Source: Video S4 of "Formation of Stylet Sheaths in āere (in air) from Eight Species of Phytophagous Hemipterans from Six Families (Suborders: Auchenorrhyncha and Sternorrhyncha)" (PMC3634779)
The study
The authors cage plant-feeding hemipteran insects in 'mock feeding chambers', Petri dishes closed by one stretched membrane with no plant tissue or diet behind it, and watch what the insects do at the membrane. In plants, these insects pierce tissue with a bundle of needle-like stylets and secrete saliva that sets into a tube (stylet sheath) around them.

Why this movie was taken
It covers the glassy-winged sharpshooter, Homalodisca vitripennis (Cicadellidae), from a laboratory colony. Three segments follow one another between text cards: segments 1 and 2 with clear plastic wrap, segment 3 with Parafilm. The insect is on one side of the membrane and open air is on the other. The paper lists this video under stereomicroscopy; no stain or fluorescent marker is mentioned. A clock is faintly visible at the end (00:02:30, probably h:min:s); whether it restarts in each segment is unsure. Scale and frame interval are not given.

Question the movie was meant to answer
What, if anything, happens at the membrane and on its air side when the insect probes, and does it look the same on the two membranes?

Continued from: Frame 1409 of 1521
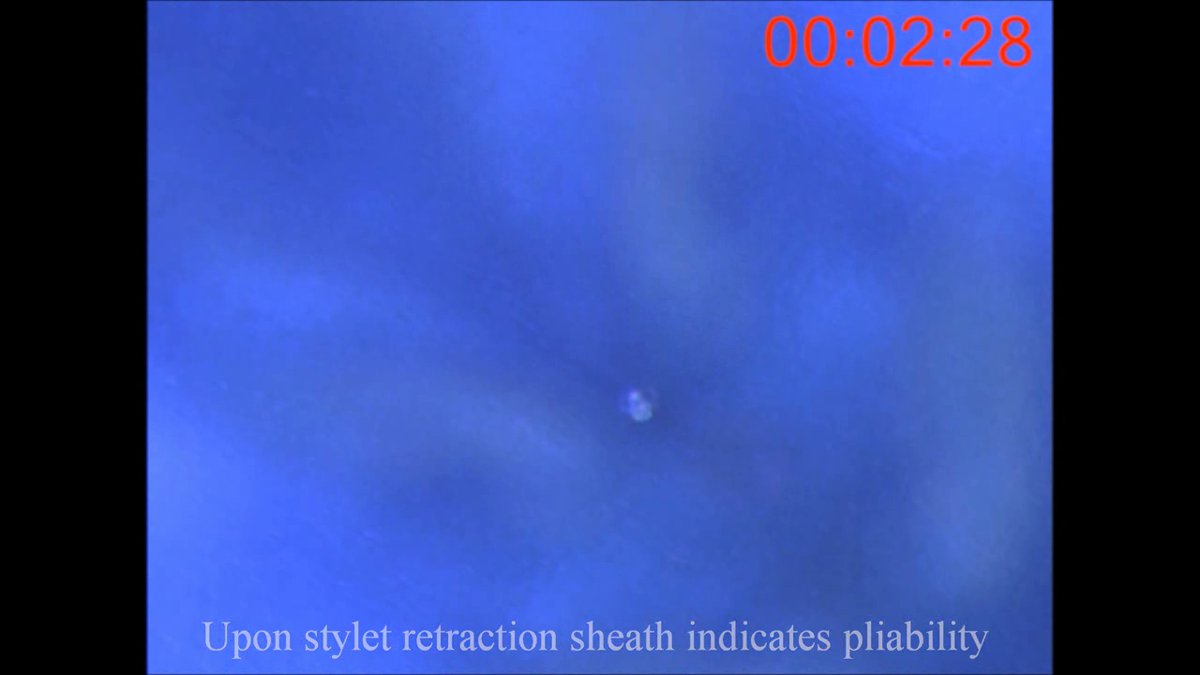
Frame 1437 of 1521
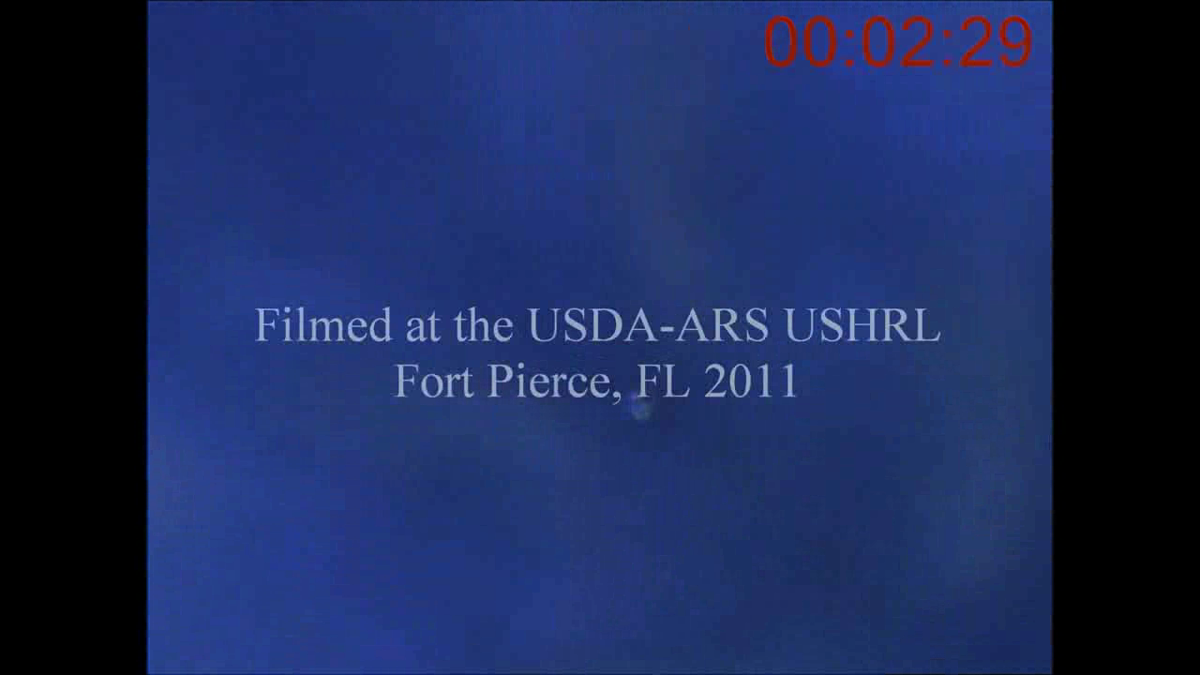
The sharpshooter's saliva deposit stays fixed to the Parafilm until the closing fade at 2:29, keeping its place and small, knobbly form with no sign of the labium returning to it. The dimming is the fade, not a change in the saliva.

Across the three segments, a glassy deposit remains on plastic wrap or Parafilm after the labium leaves, and none visibly runs. It is an elongated, beaded rod in the first segment, a knob with a lacy border seen nearly end-on in the second, and a short beaded body that bends and recovers in the third. The simplest reading is that sharpshooter saliva sets into a pliable sheath without plant cells, sap or diet, on either surface. With only one Parafilm probe, and no scale, this shows similarity in kind, not in amount or detailed shape.

The movie leaves the mechanism open. Each deposit was already present when filming of its probe began, so secretion and hardening time went unseen. The stylets and a hollow canal were never resolved, so "sheath" still rests partly on the authors' captions, while the bending behind "pliability" can be seen.

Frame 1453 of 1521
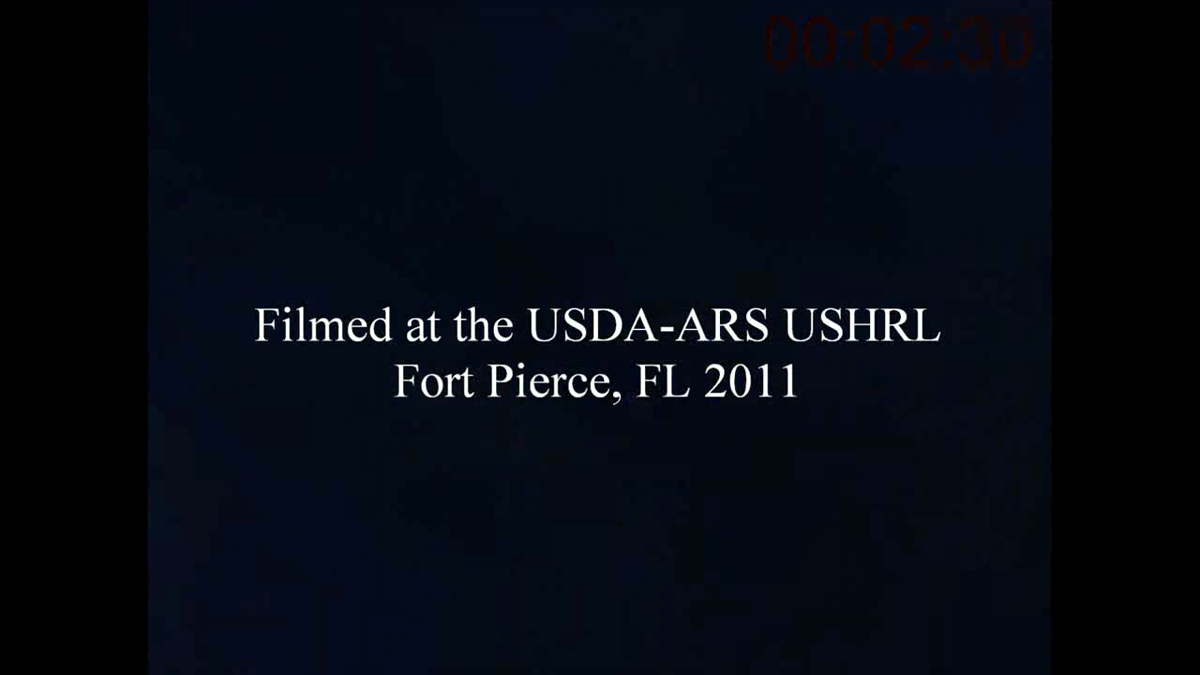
The sharpshooter's saliva deposit shows no change of its own here. It stays in place on the Parafilm as a small pale lump until the closing fade hides it at about 2:30, and no labium or limb is seen returning to it. That gives about eight seconds at one site after the labium left, and about six in its final shape, which fits set saliva but is too short to show lasting hardness.

The deposits' position on the air side is inferred rather than seen directly. It rests on their sharpness against the blurred insect, on the focus shifts on plastic wrap, and on the free end that swung over the Parafilm while its base held. A side view of stylets emerging into air, with saliva accumulating around them, would settle that point and show whether the deposit is a hollow sheath.

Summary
The sharpshooter probes through its labium with a bundle of stylets, which carry saliva out and, in plants, sap back. In plants, some of that saliva sets into a sheath around them. Here, each segment shows a small glassy deposit at the membrane that outlasts contact with the mouthparts.

In segment 1 (clock 0:15–0:20, plastic wrap), a knobbly spur projected past the labium tip; the insect then left abruptly and a short beaded rod remained. In segment 2 (0:30–1:12), the dark, two-lobed labium tip was pressed to the plastic with clear saliva over it and a rounded bulb at its edge from 0:48. At about 0:57 the body slid and the bristly tip came off the site, moving farther by 1:01, while a glassy knob with a lacy border stayed. In segment 3 (2:15–2:30, Parafilm), a pale lump projected past the probable labium tip. At 2:21–2:22 the tip slid away, drawing the deposit's free end out; over about a second that end swung back while the base held, and the deposit then kept its shape until the fade.

The saliva therefore probably set and stuck without plant tissue or diet, and on Parafilm it was still flexible. The stylets and the onset of secretion were never seen.

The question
The movie answers this partly. After probable probing, a shaped deposit is left at the membrane, and the outcome is broadly alike on plastic wrap and Parafilm. The best evidence is the beaded rod left by frame 325, labium and deposit separating between frames 865 and 1045, and the deposit bending and then holding still between frames 1229 and 1409. Refocusing on plastic wrap (frames 721 and 861) places saliva nearer the viewer than the body, and the swinging free end suits a body projecting into air, but the air-side position is still inferred.

Secretion, setting, stylets and a hollow canal are not shown, so "sheath" rests partly on the captions. Bending was seen only in the Parafilm probe. A single Parafilm probe, without scale, cannot compare amount, stiffness or detailed shape.

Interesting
1. The Parafilm deposit is dragged out as the labium leaves, then swings back with its base fixed and its visible length roughly halved (frames 1229–1409). The sheath is probably a flexible gel that the retracting stylets bend, which might let it follow stylet movements in a plant. I am confident that it bends, less so whether it recoils elastically or is pulled in by surface tension. Side-view filming of withdrawal at increasing sheath ages would test this.

2. On plastic wrap the deposit stays with specks on the film as the labium slides away (frames 865–1045), and its lacy border may be a flange that set around the labium's contact. In the authors' companion psyllid movie, micrographs show a flange joined to a beaded sheath. I am fairly confident the deposit is anchored, but not whether by adhesion, a flange or the puncture itself. Pull tests on several films, with and without punctures, would separate these.

3. The deposit is beaded in segments 1 and 3, and the segment 2 bulb sits at a different depth from a nearby knob (frames 325, 721 and 1409). The sheath may be laid down drop by drop, as in aphids [PMC3462764], though a bubble could mimic the bulb. Confidence is moderate. Side-view filming from first contact, then electron microscopy of sectioned deposits, would test it.

